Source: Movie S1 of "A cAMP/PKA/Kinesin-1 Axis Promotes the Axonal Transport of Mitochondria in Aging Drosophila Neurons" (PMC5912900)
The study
The authors film axonal transport in sensory neurons of the translucent wing of living adult Drosophila, and test what cAMP/PKA signalling does to mitochondrial transport in ageing neurons.

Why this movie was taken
It compares two genotypes at 30 days after eclosion ("aged" flies). Per the legend, top: control, dpr-Gal4, UAS-mito::GFP, UAS-luciferase RNAi; bottom: dpr-Gal4, UAS-mito::GFP, UAS-dunce RNAi. The frames carry no labels, so this order rests on the legend alone. Dunce is a phosphodiesterase that breaks down cAMP; its RNAi is used to raise cAMP. The signal (shown in grey) is GFP targeted to the mitochondrial matrix, in dpr-expressing chemosensory neurons. The region contains bundled axons from several neurons. Cell bodies lie to the left (retrograde direction), the thorax to the right (anterograde). Spinning disk microscopy, 60x objective, one frame every 2 s; the movie covers 116 s. Width 40 µm; denoised for display. No printed clock or scale bar.

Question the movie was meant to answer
Does dunce RNAi in wing neurons affect the movement of mitochondria along axons of aged flies, and if so, how?

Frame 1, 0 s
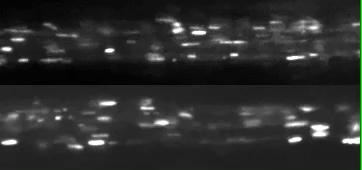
Sensory axons in the fly wing need mitochondria delivered along their length, and here the mito::GFP-filled organelles lie strung out in two axon bundles from living 30-day-old flies. From other work, axonal microtubules point their plus ends away from the cell body, so kinesin-1, linked through Milton and Miro, carries mitochondria toward the thorax, while dynein brings them back. At any moment many are parked, supplying ATP and buffering calcium locally, and in these neurons the motile share is known to fall with age.

The experiment asks whether cAMP signalling can alter that. Knocking down Dunce should slow cAMP breakdown and probably raise PKA activity, which could act on motors, adaptors or anchoring; cAMP itself is not reported here.

In both genotypes the axons already hold separate mitochondria, mostly short rods of about 1–3 µm aligned with the axon, plus some rounder ones. Fainter, blurred signal probably comes from mitochondria in deeper axons, and the hazy cluster near the thoracic end of the control bundle could be several overlapping organelles or an axonal swelling. Dunce knockdown has therefore not emptied the axons of mitochondria. One frame cannot separate parked from travelling organelles, so motility in either bundle remains unknown.

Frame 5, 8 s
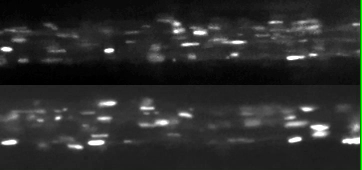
Motors are already running in both directions in the Dunce-knockdown axons. A small mitochondrion beside a large parked one travels toward the thorax, advancing about 1.6 µm in 8 s (0.2 µm/s, not perfectly even), and a fainter one in another axon creeps about 1 µm the same way. A third, hazy and probably deeper, runs about 2.4 µm toward the cell bodies (0.3 µm/s), approaching a parked cluster. Such sustained, directed displacement fits kinesin and dynein better than diffusion, although the motors are not visible. The first traveller's bright neighbour stays put, so the two were probably just close together; a fission event was not seen.

Nearly all other mitochondria hold position in both genotypes, as expected if most are anchored or not engaged with active motors at this age. In the control bundle one small mitochondrion edges about 0.4 µm thoraxward, up to the flank of a parked one; other organelles sharpen or fade in place, more likely a slight focus shift than transport. Three travellers against one slow creeper is compatible with raised motility after Dunce knockdown, but 8 s is too little to establish it.

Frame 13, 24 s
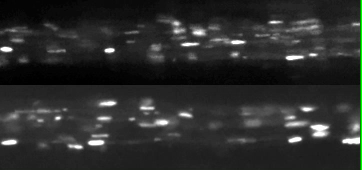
Mitochondria keep running in both directions in the Dunce-knockdown axons, as expected if kinesin and dynein are both active. The first traveller continues toward the thorax, covering another 3.2 µm in 16 s at the same 0.2 µm/s. A second, nearly still until about 16 s, sets off the same way and covers about 1.4 µm by 24 s, so its cargo–motor complex was probably switched on or released from an anchor. The faint one gains about 3.5 µm and runs alongside a long, dim mitochondrion.

Two others head toward the cell bodies. The retrograde traveller reaches 0.4 µm/s as it passes a large parked mitochondrion and comes out on its far side, so it slid by rather than splitting off. A longer rod, still until about 10 s, then runs roughly 4–5 µm and merges visually with a cluster, without proof of fusion.

Control mitochondria mostly stay parked, and a couple shift by less than 1 µm. One does travel: the small creeper slips along the parked mitochondrion and emerges on its thoracic side, about 1.8 µm on. Aged control axons therefore have working transport, while the larger number of movers favours greater motility after Dunce knockdown, still in one bundle per genotype.

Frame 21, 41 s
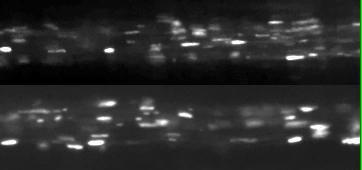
Anterograde transport dominates in the Dunce-knockdown axons, but in bouts: three small mitochondria move toward the thorax, each with its own timing. One covers about 1.4 µm in the first 7 s, then slows, adding 0.8 µm in the next 10 s. Another, alongside the long, dim mitochondrion, advances 0.6 µm in 2 s and nearly stops. The third, probably the first traveller, creeps until about 35 s, then gains roughly 1 µm in 6 s. Such unsynchronised pausing argues against tissue drift, and probably reflects kinesin detaching, dynein pulling back, or crowding and temporary tethering; the frames cannot separate these.

Retrograde traffic is quieter but not gone. The small retrograde mover recoils about 0.5 µm thoraxward by 26 s and parks. From about 37 s a rod leaves the cluster that the longer one had joined and gains roughly 1 µm toward the cell bodies, possibly the same organelle resuming after a pause.

Large mitochondria remain parked in both genotypes, so Dunce knockdown has not released the whole population. In the control axons the earlier traveller nearly stalls, gaining about 0.4 µm, and another organelle shifts 0.9 µm thoraxward, undoing an earlier step back. Sustained runs still favour the knockdown, though these two bundles cannot exclude fly-to-fly variation.

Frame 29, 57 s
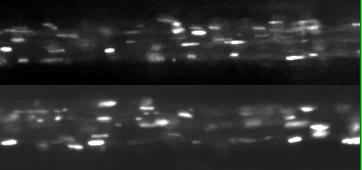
Motors in the Dunce-knockdown axons carry mitochondria both ways, with bursts, stalls and one reversal. The clearest traveller passes a near-stationary neighbour at about 43 s, runs 2 µm toward the thorax in 8 s (about 0.26 µm/s), then slows and adds only 0.5 µm by 57 s. A second small one advances about 0.7 µm by 51 s, then moves back roughly 0.8 µm. Kinesin losing out to dynein, or release and tethered recoil, could explain this; switching is rare in young wing axons (PMC4732301). The faint piece gains about 1.6 µm and separates from the thoracic end of the long, dim mitochondrion, having travelled along it, so it need not be a fission product.

The retrograde rod from the cluster runs about 4 µm at roughly 0.5 µm/s to the edge of the view, and from about 51 s a blurred, probably deeper organelle moves 2 µm the same way.

In a control axon, the stalled small mitochondrion restarts at about 45 s, runs nearly 2 µm thoraxward in 6 s (0.3 µm/s) and fades while moving. That is a genuine run, as fast as the knockdown's anterograde ones. Other control changes look like focus. The knockdown still has more movers, but its large mitochondria stay parked too.

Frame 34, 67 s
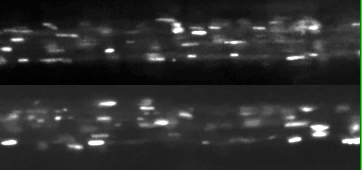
Kinesin-type transport in the Dunce-knockdown axons continues as short bursts separated by stalls, while dynein-type transport runs on in a deeper axon. One small mitochondrion, the main traveller of the last interval, advances about 0.9 µm toward the thorax between 57 and 61 s, then barely moves through 67 s. No parked mitochondrion is visible beside it, so crowding within its own focal plane is not an obvious cause; motor detachment, an opposing dynein or a tether could all produce the stall. The organelle that had reversed slips back another 0.3 µm by 61–63 s, regains it and pauses, as if its opposing motors were nearly balanced or a tether held it. The faint piece ahead of the long, dim mitochondrion creeps only about 0.3–0.5 µm.

The blurred retrograde organelle covers nearly 4 µm toward the cell bodies, about 0.4 µm/s, passing parked mitochondria that do not shift.

Control mitochondria keep their places. Some sharpen while the thoracic-end cluster blurs, consistent with changing focus. The genotype difference persists here through one thoraxward burst and one retrograde run, with most knockdown mitochondria still parked.

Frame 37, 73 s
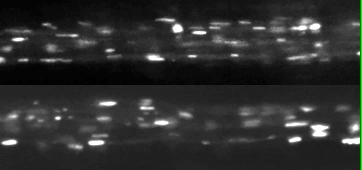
Motors in one Dunce-knockdown axon resume thoraxward transport after a reversal and a pause. The small mitochondrion that had been moving back toward the cell bodies near 57 s shifts little until about 69 s, then advances roughly 0.9 µm by 73 s, about 0.2 µm/s. Its return to the original direction suggests kinesin stayed on the organelle, or quickly re-engaged, while dynein or a tether briefly held it. The main traveller of the last interval, in another axon, stays stalled, and the faint piece ahead of the long, dim mitochondrion makes no further headway.

Retrograde motion passes from one organelle to another: the blurred one gains about 1 µm more before it is lost, and a hazy rod that had been parked sets off at about 67 s, moving roughly 1.5 µm toward the cell bodies by 73 s. The large mitochondria remain parked.

In control axons I see no sustained run. Several mitochondria appear or sharpen where haze already lay, while others fade in place, so a focus change explains them better than arrival. That change also resolves much of the thoracic-end cluster into a rod beside a rounder mitochondrion, favouring several close organelles over an axonal swelling. The contrast persists in this window.

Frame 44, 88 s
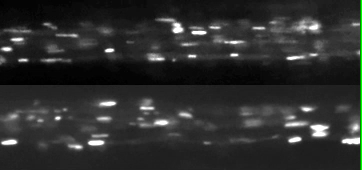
Transport in the Dunce-knockdown axons slows to small, interrupted steps, while a control axon begins a run. The faint piece ahead of the long, dim mitochondrion gains roughly 0.5 µm between 75 and 83 s, then stops. In another axon, the small mitochondrion that had restarted holds still from about 75 to 81 s, shifts about 0.3 µm within 2 s, and stays there. The hazy retrograde rod pauses at about 75 s beside a parked organelle, then leaves after about 85 s, gaining nearly 1 µm toward the cell bodies by 88 s. Their different timing argues against tissue drift. Brief motor engagement against a tether or opposing motor is likely, although the shortest steps could also be recoil within an anchored network. The large mitochondria remain parked.

In a control axon, a hazy rod enters from the cell-body side at about 79–81 s and advances close to 2 µm thoraxward by 88 s (about 0.3 µm/s), passing beside parked mitochondria. Elsewhere in that bundle, rods sharpen while neighbours fade in place and the thoracic-end cluster blurs again, which supports focus change over transport. In this window the control moves about as much as the knockdown.

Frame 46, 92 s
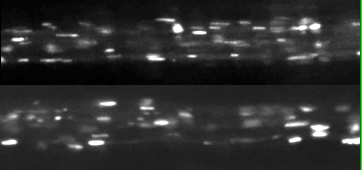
Motors keep one mitochondrion moving in each genotype over these 4 s. In the Dunce-knockdown axons, the hazy rod that had just left its pause runs about 1.2 µm toward the cell bodies (0.3 µm/s), sliding beside a tilted parked mitochondrion that does not shift; dynein is the likely driver. The large mitochondria and the small thoraxward movers, including the faint piece ahead of the long, dim one, stay in place. Dunce knockdown therefore seems to permit intermittent bouts rather than keep motors continuously engaged; tethering, inactive kinesin or balanced opposing motors could each hold the rest here.

In a control axon, the rod that entered from the cell-body side edges about 0.5 µm thoraxward along the flank of a parked mitochondrion. Other control mitochondria change abruptly at 92 s, but in place: a short rod sharpens from haze already present at 90 s, and the thoracic-end cluster again resolves into a rod beside a rounder organelle. Others dim simultaneously, which points to a focus shift. A tilted rod now looks continuous with its small thoracic-side neighbour, but with both dimmed by defocus I cannot call this fusion. The interval adds little to the genotype difference.

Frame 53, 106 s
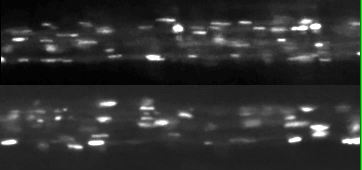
Retrograde transport strengthens in the Dunce-knockdown axons. A small mitochondrion parked until 96 s moves about 1 µm toward the cell bodies in 2 s, then probably covers another 2–2.5 µm by 102 s (about 0.6 µm/s). It seems to reach a parked mitochondrion, which brightens first at its thoracic end; overlap or fusion would look alike. The longer rod, already travelling, continues about 5 µm the same way (0.35 µm/s), slides past a large parked mitochondrion and comes out clear of it by 102–104 s, then slows, so it was not split from that neighbour. Such directed motion suggests dynein, although in these neurons depleting either kinesin-1 or dynein reduces movement both ways (PMC4732301). Meanwhile the faint piece ahead of the long, dim mitochondrion restarts thoraxward, gaining about 1 µm before merging visually with a bright neighbour.

In a control axon, the rod from the cell-body side emerges beyond the parked mitochondrion and travels over 2 µm thoraxward, pausing near 96–102 s, then reaching about 0.3 µm/s. Its progressive displacement is not explained by focus. The contrast therefore probably lies in how often mitochondria move, with similar anterograde speeds.

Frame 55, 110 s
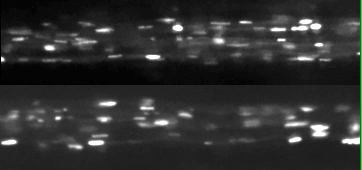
Motors carry one clear mitochondrion in each genotype over these 4 s, in opposite directions. In the Dunce-knockdown axons, a short rod leaves its place between parked neighbours and moves about 0.8 µm toward the cell bodies, near 0.2 µm/s. It is probably the longer retrograde traveller of the last interval. The rods lying alongside it stay fixed, so tissue drift cannot explain the shift, and dynein is the likely driver.

In a control axon, a small rod, probably the same traveller as before, runs about 1.5 µm thoraxward and speeds up, averaging roughly 0.4 µm/s. That is at least as fast as the knockdown's earlier anterograde runs, which supports the view that kinesin still works in aged control neurons and that bouts are simply rarer. Other control mitochondria sharpen or fade in place, and several small spots appear with them, consistent with focus change. This interval itself shows no excess of movement after Dunce knockdown.

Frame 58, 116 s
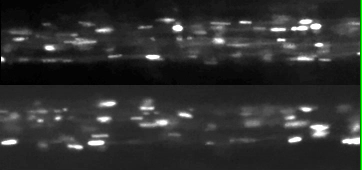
Motors carry a mitochondrion thoraxward in the control bundle while the knockdown's clearest mover runs down. A small control rod, the same traveller as before, gains about 1 µm in 6 s, slower than in its last burst, and ends overlapping a parked rod; I cannot tell passing, docking or fusion apart. In the Dunce-knockdown axons, the retrograde rod moves only about 0.3 µm more toward the cell bodies, mostly by 114 s, then stops, perhaps because dynein disengages or a tether catches it. The faint thoraxward piece probably slides on about 0.8 µm beside its bright neighbour by 114 s, favouring passing over fusion. Other knockdown mitochondria sharpen or blur in place at 116 s, as a focus shift would cause.

Across the whole movie, the knockdown axons show roughly seven travellers, in both directions and with frequent pauses. The control shows two clear ones, both thoraxward: one from the start that ran fastest at about 45–51 s, and one after about 80 s. This supports Dunce loss raising how often mitochondria move, probably through cAMP/PKA, rather than clearly raising their speed. One bundle per genotype cannot establish that, and cAMP, PKA and motors were not visualised.

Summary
Wing sensory axons rely on motors to distribute mitochondria. From other work in these neurons, microtubule plus ends point toward the thorax, kinesin-1 and dynein are both needed for movement in either direction, and ageing mainly lowers the chance that a run starts (PMC4732301). In these 30-day-old flies, most mito::GFP-filled mitochondria stayed parked in both genotypes for 116 s.

In Dunce-knockdown axons, mitochondria moved both ways from the start. Three small ones went thoraxward at about 0.2–0.3 µm/s in runs, broken by stalls and one reversal near 51–63 s; the longest covered about 10 µm by 61 s, then parked. Four others or so ran toward the cell bodies: at 0–24, 37–53, 51–69, 67–75, 85–114 and 96–102 s. Thoraxward movement dwindled to small steps by 88 s, but some organelle was moving in nearly every interval.

Control axons showed two clear thoraxward travellers. One crept from 0 s past a parked mitochondrion, stalled, then ran nearly 2 µm at 45–51 s; the other entered at about 80 s and reached roughly 0.4 µm/s near 108 s. Many other control changes were focus shifts. Motors therefore still work in aged control axons; Dunce loss probably makes transport bouts more frequent, perhaps through cAMP/PKA altering motor activation or anchoring.

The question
Partly. Dunce knockdown is associated with more moving mitochondria in aged axons, roughly seven travellers against two, and with clear retrograde runs that the control bundle lacked apart from shifts under 1 µm. The difference is plainest at 0–24, 37–73 and 96–106 s, and absent near 80–92 s. Anterograde speeds do not clearly differ: the control's best runs matched or exceeded the knockdown's. Most knockdown mitochondria stayed parked, visible by comparing 0, 41, 73 and 116 s.

The evidence is one bundle per genotype. Focus changes in the control, especially after about 65 s, could hide movers as faint as the dimmest ones counted in the knockdown. The movie contains no young flies, so it cannot show rescue of an age-related decline. Nor does it report cAMP or PKA, so the mechanism remains inferred.

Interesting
First, most travellers were dimmer than the parked mitochondria, and several were under 1 µm long, while the brightest ones stayed parked even after Dunce knockdown. Anchoring or drag may depend on size. Confidence is modest, because three travellers were rods of about 1.4 µm, overlapping the parked range. Measuring length against motility in many flies, with Drp1 altered to change mitochondrial size, would test it.

Second, several travellers that seemed to emerge from parked mitochondria (around 24, 43, 57 and 102 s in the knockdown, 22 s in the control) were already moving before they reached them and came out on the far side. They were passing, in the same or a neighbouring axon, rather than being split off. Some runs ended overlapping a parked organelle (102 and 116 s), where docking or fusion stays open. Photoactivating matrix GFP in single labelled axons would show whether contents are exchanged.

Third, several knockdown retrograde runs reached 0.4–0.6 µm/s, against 0.2–0.3 µm/s for typical anterograde runs there. Dynein runs may face less opposition or tethering. With only a handful of tracks, some blurred, confidence is low; faster imaging with many tracks, and partial reduction of each motor, would test it.

